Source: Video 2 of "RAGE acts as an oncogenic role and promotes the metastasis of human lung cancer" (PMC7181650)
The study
The authors make stable clones of the human lung adenocarcinoma line A549 that overexpress RAGE (receptor for advanced glycation end-products), and test what RAGE does to cell growth, migration and behaviour in a mouse xenograft model.

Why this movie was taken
It is a live wound healing assay of a RAGE-overexpressing A549 subclone (which of the two clones is not stated); a separate movie shows the parental line. Cells were seeded in a silicone insert, which was removed to leave a cell-free gap of about 500 µm, and kept in serum-free medium for 24 h. Single panel, greyscale transmitted-light image from a confocal microscope; no fluorescent marker is mentioned. The cell sheets lie left and right, with the gap running vertically between them. One image every 15 min at a fixed position; the clock is printed at bottom left, from about 2 h 15 min to 14 h 45 min in the usable frames. No scale bar.

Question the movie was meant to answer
How do cells of this subclone behave at the edges of a cell-free gap over time, and how does the gap change, if at all?

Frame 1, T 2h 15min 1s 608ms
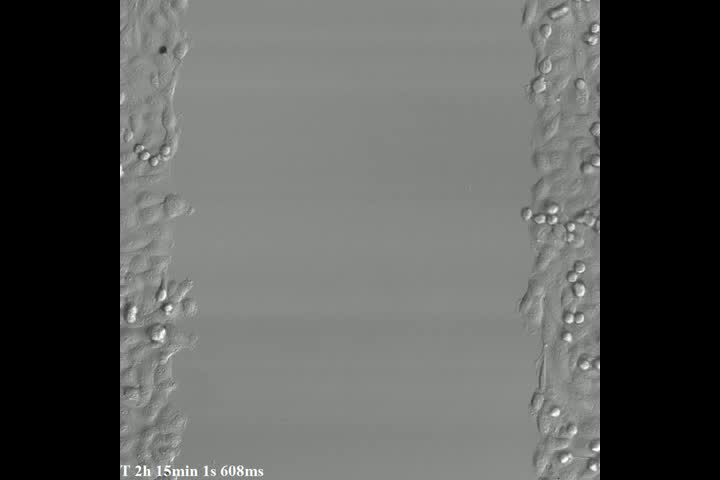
Two sheets of A549 lung adenocarcinoma cells, made to overexpress RAGE, face each other across bare substrate. Removing an insert frees the sheet edges without crushing cells, so the border cells simply lose neighbours on one side. In epithelial sheets generally, that loss lets edge cells extend Rac- and Arp2/3-driven lamellipodia, grip the substrate through integrins and pull followers along by their junctions. Serum-free medium should limit proliferation, so gap closure would mainly report spreading and migration.

RAGE could push either way. It binds ligands such as HMGB1 and S100 proteins and can signal through DIAPH1 to Rac1 and Cdc42, favouring motility. Yet it is abundant in normal alveolar type I cells, often reduced in lung cancer, and can strengthen adhesion and spreading.

By 2 h 15 min the sheets have hardly entered the gap: both fronts are still fairly straight and the space between them holds no cells. A few border cells push out short, ruffled protrusions, while one on the right-hand sheet stretches a thin process along the edge rather than into the gap. Rounded, refractile cells, some paired, sit among the flat ones; they may be dividing, dying or poorly attached, which one frame cannot settle.

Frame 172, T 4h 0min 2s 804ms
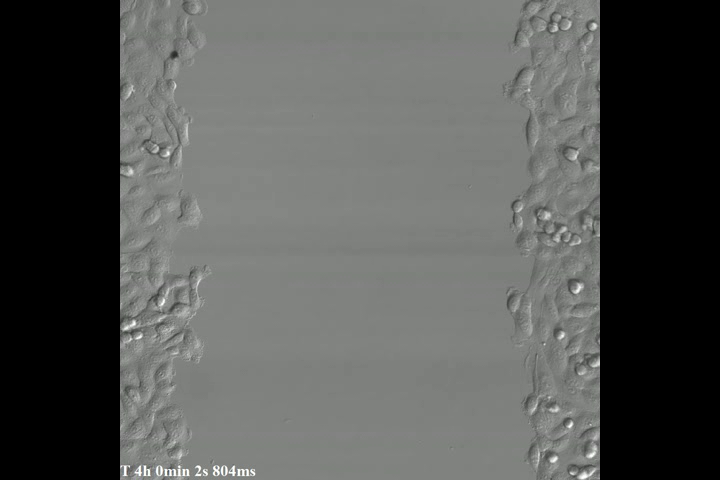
Both sheets have begun to enter the gap, but slowly and unevenly: by 4 h the fronts have advanced only a fraction of a cell length to about one cell length, and the opening is still wide. On the left, one leader's pointed tip broadens into a ruffled fan, while a neighbour reaches obliquely outward and stays joined to cells behind it, forming a stretched mesh with small spaces. This fits Rac-driven protrusion restrained by retained cell-cell adhesion, so cells pull on their neighbours rather than break away. Both fronts remain attached to their sheets, and no cell migrates alone across the gap.

Several rounded cells on the right are no longer round, probably because they spread, though some may have detached. Near the top of that sheet, a large rounded cell gives way within 15 min to a cluster of smaller ones, probably by division. Serum withdrawal may therefore not have stopped proliferation, but the front's advance appears mainly migratory. Without the parental line, none of this can be assigned to RAGE.

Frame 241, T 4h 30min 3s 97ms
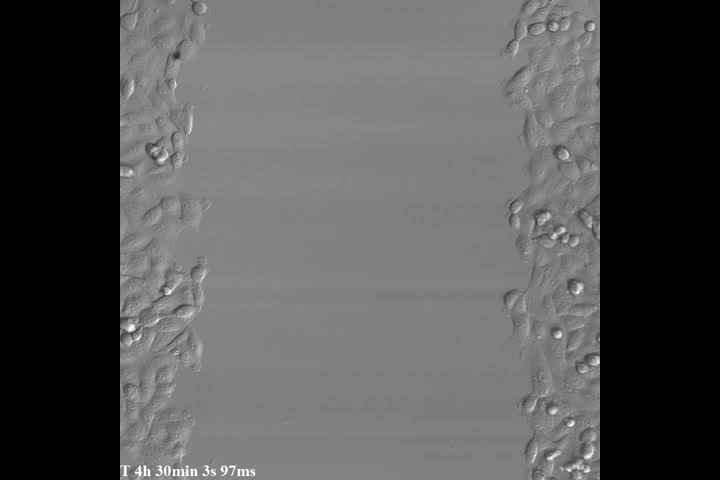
Both sheets remodel their edges more than they advance, and the gap barely narrows in this half hour. The left-hand leader does not hold one direction: its lower margin extends a small projection, then 15 min later a new lobe forms at the opposite corner. Unstable Rac-driven polarity would explain such switching, with little net gain per cycle.

In the stretched mesh below it, the outermost cell draws its ruffled fan back into a blunt tip and its body rounds up. The thick arm behind it shortens, leaving a slender link to its neighbour. Myosin II contraction against retained adhesions probably drives this; the junctions are strained but the cell stays attached. At the top of the right-hand sheet, border cells do move outward, about half a cell length, in a connected chain.

Deep in the lower right-hand sheet, refractile cells become a cluster of small bright bodies. This suggests apoptotic blebbing, though division or clumping remains possible.

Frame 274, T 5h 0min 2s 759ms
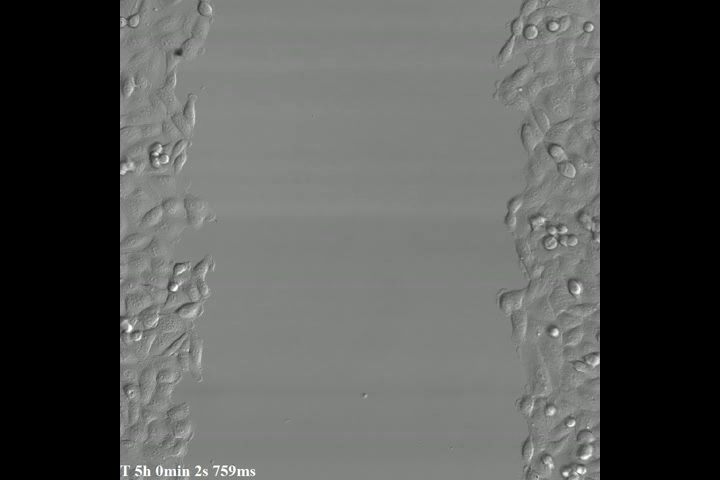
Border cells on both sides resume protrusion, but the front gains only a fraction of a cell length where it advances most, so the gap narrows slightly. The outermost cell of the left-hand mesh, blunt and contracted at 4 h 30 min, stretches out again and rebuilds a ruffled end. Its retraction was therefore one phase of a protrusion-contraction cycle, probably Rac-driven extension alternating with myosin pulling.

The leader above it shifts its main protrusion from the upper toward the lower corner, again without stable polarity. Farther up, a border cell extends mostly parallel to the edge, effort that does little to close the gap. Opposite, a rounded border cell on the right opens a ruffled fan outward while staying joined to its sheet.

Inside the right-hand sheet, a few oval cells round up, possibly for mitosis or by losing adhesion. The small bright bodies lower down now appear as fewer, larger ones, which weakens my blebbing interpretation and leaves regrouping of loose cells possible.

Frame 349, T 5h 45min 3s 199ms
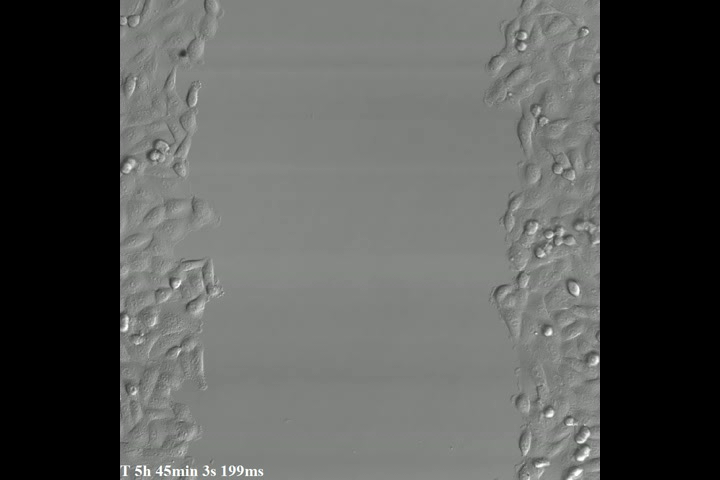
Cell division is now the clearest activity, while the fronts gain only a fraction of a cell length where they move most. Just behind the right-hand edge, an elongated cell shortens, rounds up over about 30 min, and is replaced by two small cells by 5 h 45 min, the sequence expected of mitosis. Deeper in, the lower of two oval cells becomes a round pair within 15 min while its partner flattens, and a large round cell at the top of this sheet also becomes two. This favours mitosis over detachment for much of the rounding I left open, and shows that serum withdrawal has not stopped the cycle by this time. The mid-sheet cluster keeps rearranging; some of its bodies are probably daughters, but death is not excluded.

At the left front, the outermost mesh cell elongates along the edge and builds a ruffled foot at its lower end, still linked to neighbours. Protrusion thus remains partly sideways, and the new daughters have not visibly pushed the edge forward.

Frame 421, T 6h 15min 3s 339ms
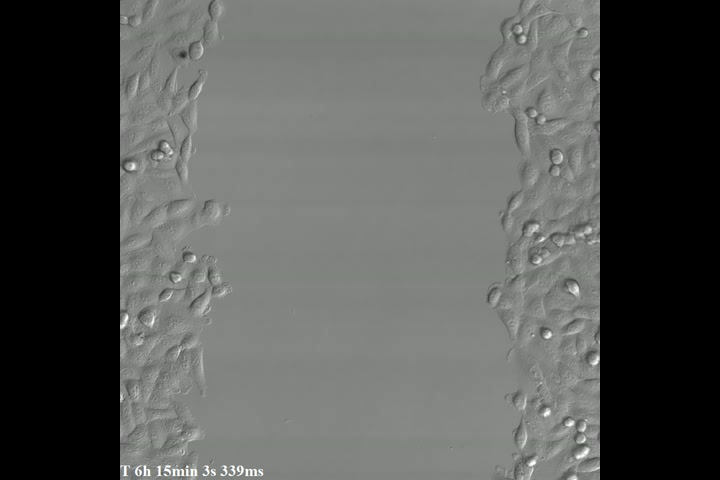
Contraction in the left-hand mesh now outweighs its extension. Between 6 h and 6 h 15 min the arm cell bridging its top shortens into a small rounded body, and the arch it formed opens. The outermost part stays out, with its ruffled foot slightly farther forward. Myosin-driven tension has probably made this arm lose substrate grip or part of a junction, though rounding before mitosis is also possible. Where adhesion holds, the gain is modest: the leader above moves outward by a fraction of a cell length behind a small ruffled tip, and right-hand border cells near the top flatten into a broad joint lamella. The gap remains wide.

Rounding also reaches the margin. A left-hand border cell near the top becomes smooth and oval by 6 h 15 min, perhaps entering mitosis, which would temporarily remove its protrusion. In the lower right-hand sheet, a bright elongated body resolves into two round cells by 6 h, probably another division. The mid-sheet cluster regroups without clear fragmentation, so death there remains unproven.

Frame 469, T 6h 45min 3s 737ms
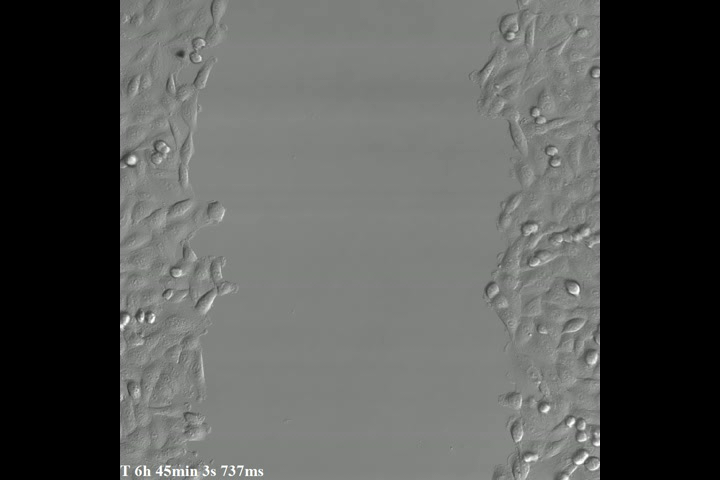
Mitosis now reaches the left margin itself: the border cell that had rounded near the top becomes a smooth sphere with a faint line across it at 6 h 30 min, probably the metaphase plate, and is two daughters by 6 h 45 min. They lie one behind the other along the edge, so this division adds cells without extending the front. A second left-hand cell deeper in rounds and splits on the same schedule, and a large round cell in the right-hand sheet probably does too. One earlier daughter at the top right has begun to flatten while its sister stays round, so regaining adhesion is slower than division.

The arm cell of the left mesh re-spreads undivided, which favours transient contraction over mitotic rounding. The leader above loses its ruffled tip and becomes compact, while the outermost mesh cell and a pointed right-hand border cell gain a little ground. These losses are confined to single cells: most of both margins keeps creeping forward, and the gap narrows by roughly 12 µm in this half hour if its first width was 500 µm.

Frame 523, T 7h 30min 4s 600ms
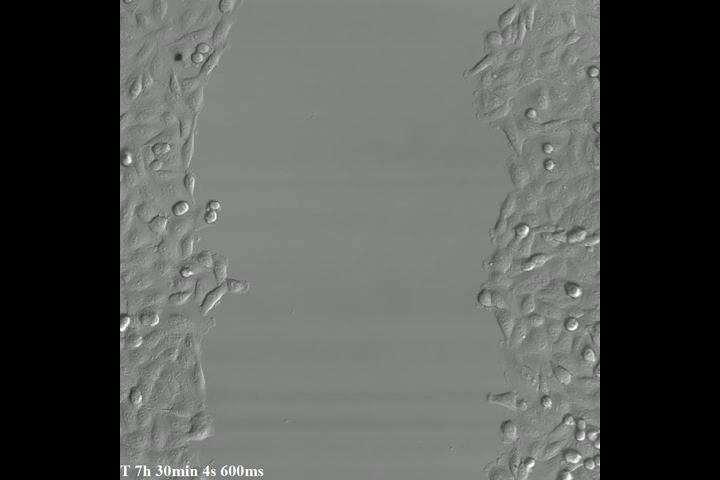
Mitosis now takes over one of the front's own leaders. The left-hand leader that was compact at 6 h 45 min becomes a smooth sphere by 7 h and two daughters by 7 h 15 min, so its lost ruffles were the onset of mitotic rounding rather than only a polarity lapse. In cultured cells generally, mitotic entry dismantles most focal adhesions and stiffens the cortex; here the round daughters lie along the edge and hold slightly less ground than the leader had. Its follower also rounds by 7 h 15 min, and a spindle-shaped cell in the lower right-hand sheet does too; both remain single at 7 h 30 min.

Cells that stay spread still advance. The outermost mesh cell pushes its ruffled foot out by a fraction of a cell length without detaching, and a lower right-hand border cell draws out into a blunt-tipped process. The deeper left-hand daughters begin flattening, but the pair near the upper margin remains round after 45 min. The gap narrows only slightly.

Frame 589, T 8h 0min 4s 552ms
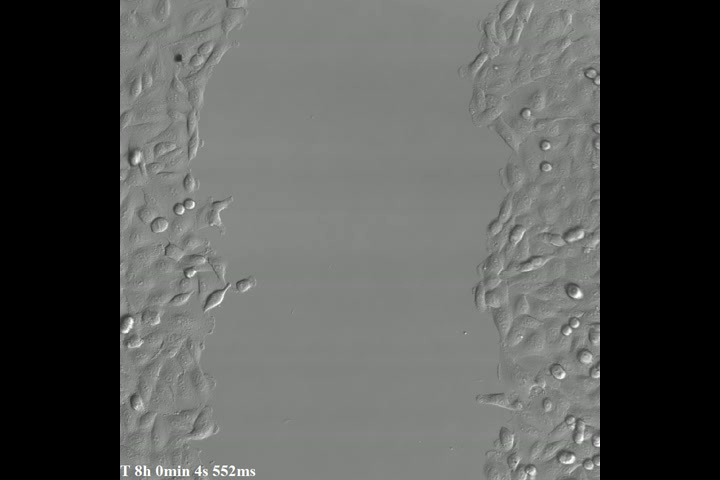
The left mesh nearly loses its outermost cell. Its neck to the follower thins by 7 h 45 min, and by 8 h the two bodies stand apart, the follower with a pointed tip aimed at a small rounded cell that keeps its ruffled outer edge. Only a barely visible strand appears to bridge them. Opposing traction and contraction probably stretched the junction to a thread, so this is the closest either front has come to releasing a cell, but not a clear escape. It has gained little ground so far.

The leader's daughters return to the front. One starts protruding by 7 h 45 min, and by 8 h both have flattened, with arms pointing outward and along the edge, so mitosis stopped this leader's protrusion for only about an hour. The pair near the upper margin has also flattened, but more slowly.

Division continues behind them: the follower and a round right-hand cell each split by 7 h 45 min, and a neighbour of the follower's daughters rounds up with a probable metaphase plate. The lower right-hand process lengthens modestly. Both fronts also advance along most of their length, though the gap stays wide.

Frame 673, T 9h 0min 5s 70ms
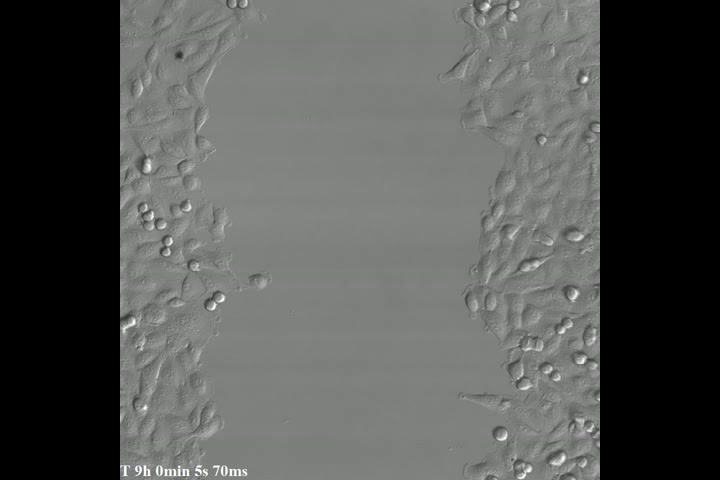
Mitosis keeps removing cells from the fronts while spread cells advance. At the lower right margin, a flat border cell contracts into a spindle by 8 h 15 min, becomes compact, and is two daughters by 8 h 45 min; the broad lamella it held is gone, leaving a notch. A cell behind it also divides by 9 h, and another near the bottom becomes a smooth sphere, still single. Several left-hand cells divide too, including the one with the probable plate.

The left mesh's pointed follower rounds by 8 h 15 min and splits by 8 h 30 min, so its mitotic rounding, rather than opposing traction alone, probably helped thin their junction. Its former partner moves outward by roughly a cell diameter behind a ruffled edge, but a fine strand now runs back to another mesh cell, so the partner advances tethered rather than free.

A spindle-shaped cell at the upper right and the lower right-hand process make similar gains. Despite the notch, most of the right front advances, more than the left does, and the gap narrows while staying wide.

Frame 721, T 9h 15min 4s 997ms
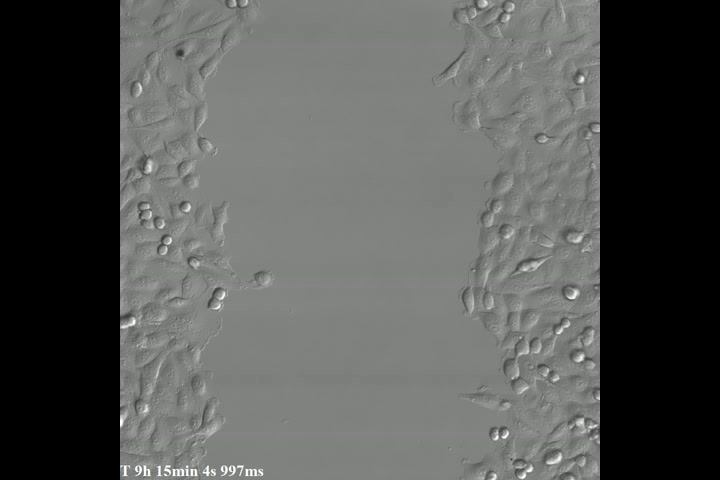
Division keeps feeding the right-hand front, and earlier daughters begin to regain adhesion there. The smooth sphere near the bottom is two round daughters by 9 h 15 min, confirming that its rounding was mitotic; they lie across the margin rather than along it, but still show no protrusion. Farther up, the daughters that replaced the contracted border cell lose their round outlines and start to flatten, and a neighbouring pair moves apart and becomes angular, probably as integrin adhesions reassemble. Just behind the middle of this margin, an irregular cell becomes round, perhaps entering mitosis.

Protrusion is patchy. An upper right-hand border cell opens a broad, fan-like lamella, the clearest gain here, and the spindle cell above it inches outward, while the lower process stalls. On the left, the outermost mesh cell rounds up and barely advances, with its strand still visible, which favours tethering over full separation. A flat cell below it extends its margin slightly. The gap remains wide.

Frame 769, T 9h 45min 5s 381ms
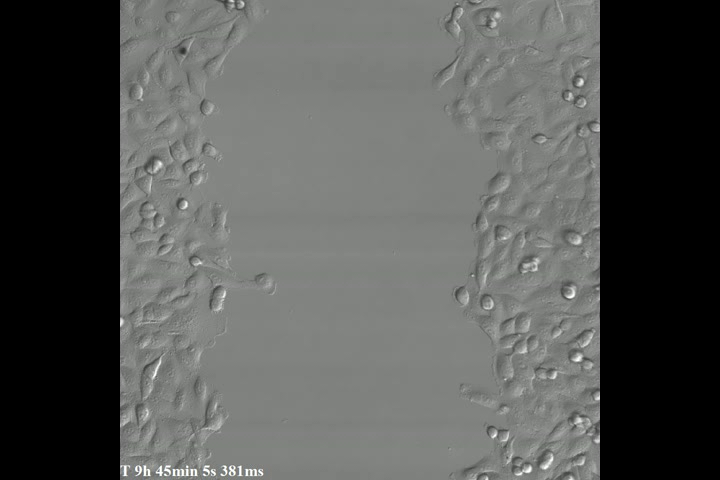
Daughter cells that had just divided now rebuild part of the right-hand margin. The pair that replaced the contracted border cell flattens by 9 h 30 min, and by 9 h 45 min a thin lamella fringes the upper cell, partly refilling the notch. Re-formed integrin adhesions probably allow this. The pair near the bottom only begins to turn angular.

Meanwhile new cells round up. In the upper right-hand sheet a cell is compact at 9 h 30 min and two at 9 h 45 min; a cell beside the mid-margin becomes spherical, as does a left-hand border cell, both still single. A bright spindle cell rounds, then becomes lobed, which could be cytokinesis with cortical blebbing, abnormal division or early death. The rounded cell I suspected of mitosis behind the mid-margin turns angular without dividing, weakening that reading.

The left mesh's outermost cell remains linked by a now thicker strand, probably because the cells behind are spreading along it. The upper right fan and the flat left-hand cell gain slightly, the lower process stalls, and the gap stays wide.

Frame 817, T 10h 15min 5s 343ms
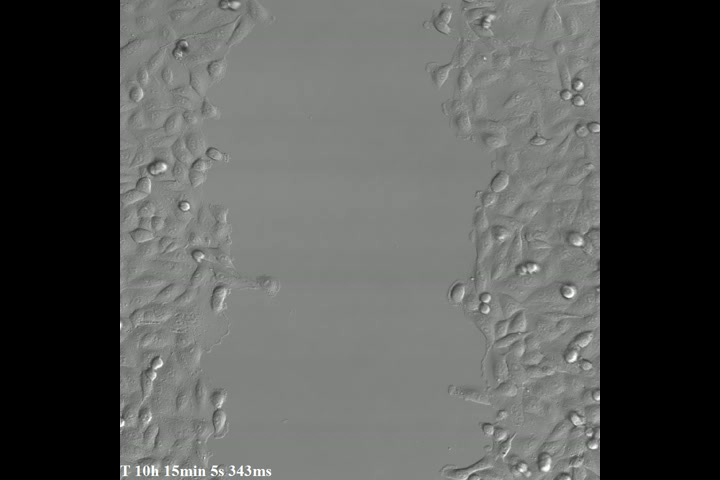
Spread border cells, mainly on the right, now gain ground while mitosis continues among them. The lower right-hand process, stalled earlier, moves outward by a fraction of a cell length; its rear end shifts with its tip, so the cell is probably translocating rather than only stretching. A bottom border cell elongates behind a ruffled tip, and an oval mid-margin cell edges out behind a crescent-shaped lamella. The upper spindle cell replaces its pointed end with a fan facing another way, probably because Rac activity has moved to a new site.

The mid-margin sphere elongates by 10 h and is two daughters by 10 h 15 min, and the left-hand cell with the midline splits too. The rounded left border cell instead turns angular without clear division, so its rounding was probably contractile. The lobed right-hand cell breaks into several uneven bright bodies, and a left-hand spindle cell becomes beaded; early death or abnormal division are possible.

The left mesh's outermost cell flattens but stays tethered, and the gap narrows only slightly.

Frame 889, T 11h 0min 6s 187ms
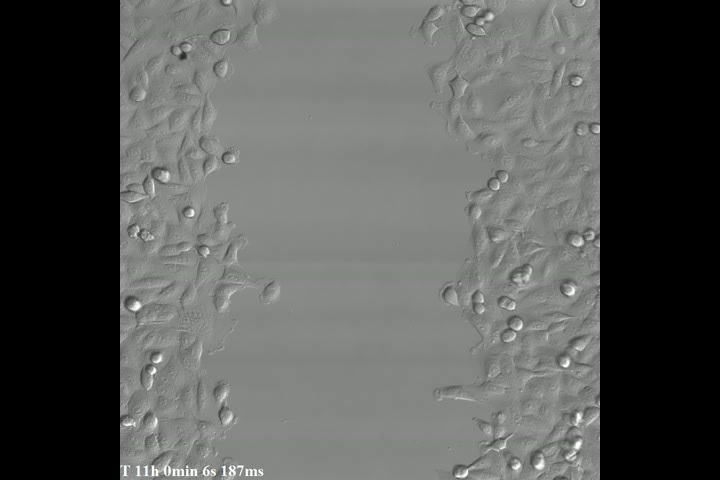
Mitosis and protrusion still trade off at the margins, but the left mesh now shows followers catching up with a stalled leader. Its outermost cell pulls in its ruffles, becomes oval and gains almost nothing, while the compact cell behind it spreads along the tether and shortens the exposed strand. Retained adhesion is probably guiding this follower's protrusion. A neighbour extends an oblique arm, and a left border cell farther up moves outward by about its own diameter, though it rounds and blebs.

On the right, the lower process and the upper cells make the clearest gains. The bottom border cell loses its ruffled tip and rounds on a thin arm, contracting or perhaps entering mitosis. A mid-margin oval cell rounds and divides by 10 h 45 min. Deeper, three neighbouring cells round up together; by 11 h one is constricting at its middle and the other two are still single.

A left-hand cell becomes two irregular bodies, probably blebbing daughters. The right-hand bodies I called broken up now form one lobed mass, weakening fragmentation. Both fronts advance along most of their length, about equally, but the gap stays wide.

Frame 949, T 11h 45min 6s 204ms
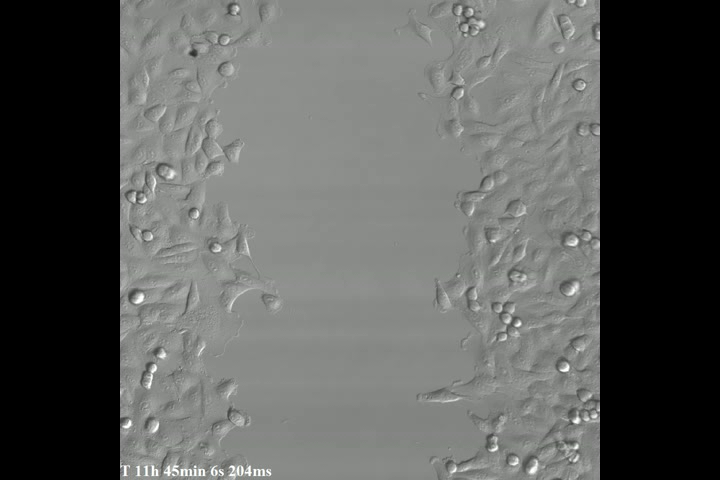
Clustered mitoses dominate this interval, while tethered followers and spread border cells advance. The three rounded cells behind the lower right margin become six small ones by 11 h 15 min, so neighbouring cells divided almost in step. One daughter is irregular and blebbed at first but smooths by 11 h 45 min, consistent with transient cortical blebbing around cytokinesis. Star-shaped cells near both ends of this margin round up; the upper divides by 11 h 30 min, the lower apparently by 11 h 45 min.

In the left mesh, the follower spreads until it almost meets the outermost cell, and a neighbour extends a thin process to the same bridge, so retained contacts probably guide protrusion. The blebbing left border cell re-spreads undivided as a fan, favouring contraction over mitosis or death.

On the right, the lower process advances as its rear narrows, and a topmost border cell moves outward with no clear bridge to the sheet, though a thin lamella could be missed. The lobed mass becomes more compact without scattering, further weakening fragmentation. Both fronts keep advancing, and the gap falls to about 60% of its first visible width.

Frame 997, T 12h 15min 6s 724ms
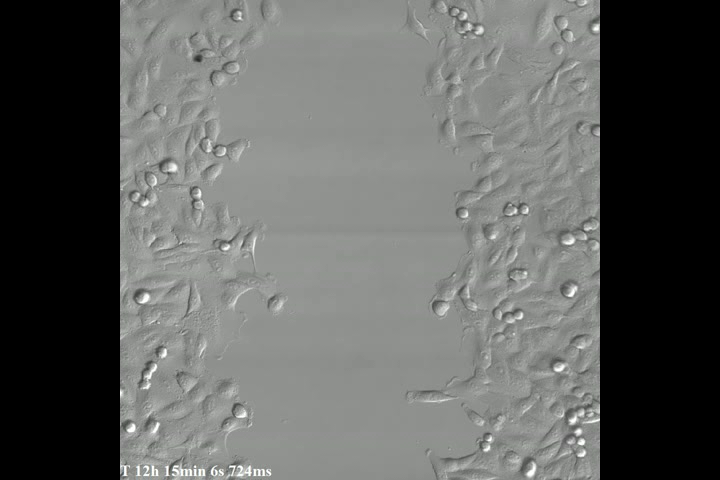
A promising right-hand leader stops protruding while its neighbours keep moving. The triangular border cell at the middle of the right margin contracts into a compact, round body by 12 h and is still undivided at 12 h 15 min, so either mitotic entry or myosin-driven contraction fits. Just above it, a star-shaped cell behind the front does divide by 12 h, and its daughters separate. On the left, the upper border sphere divides by 12 h. A cell directly behind the fan-shaped border cell rounds, then becomes two by 12 h 15 min, without visibly pushing the fan forward.

The lower right-hand process makes the clearest gain: its tip and rear move outward together while the cell behind keeps contact, supporting translocation with a follower. The bottom border cell that had rounded re-spreads, apparently undivided, favouring contraction.

The left mesh's outermost cell rounds further and gains little. The topmost right cell realigns along the edge rather than crossing, so the gap remains wide.

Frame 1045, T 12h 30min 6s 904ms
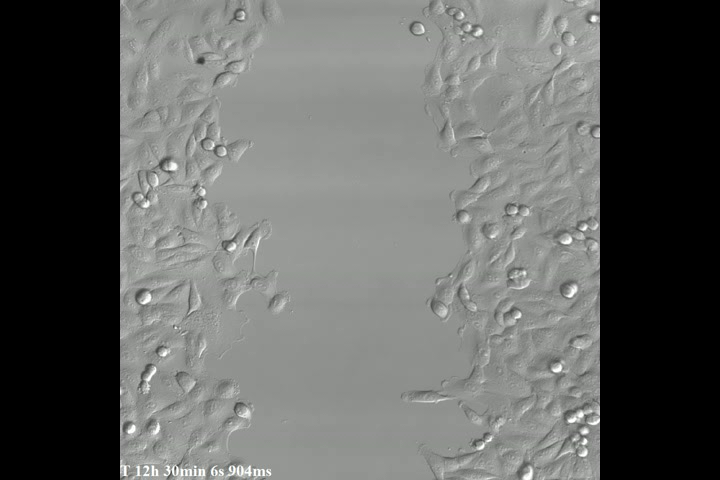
Rounding now stops the most isolated leader. The topmost right-hand cell, stretched along the edge at 12 h 15 min, is a smooth, bright sphere by 12 h 30 min, with small specks around it that may be remnants of its withdrawn processes. Mitotic entry is likely, though it has not divided and rapid contraction or loss of adhesion would look similar.

Other border cells regain grip. The left upper daughters, oval before, become angular and put out thin ruffled margins, so they re-spread within about half an hour of division. The compact mid-right cell turns oval and less refractile without dividing, which favours contraction over mitosis. Above it, border cells extend a thin lamella between neighbours.

In the left mesh, a follower's body now fills much of the bridge behind the outermost cell, which ruffles outward slightly. The lower right process and bottom border cell gain modestly. Deeper right, the lobed mass, now almost three hours old, has neither scattered nor cleanly divided, which suggests a stalled or abnormal division more than fragmentation. A flat cell beneath it draws up and begins to round against it. The gap stays wide.

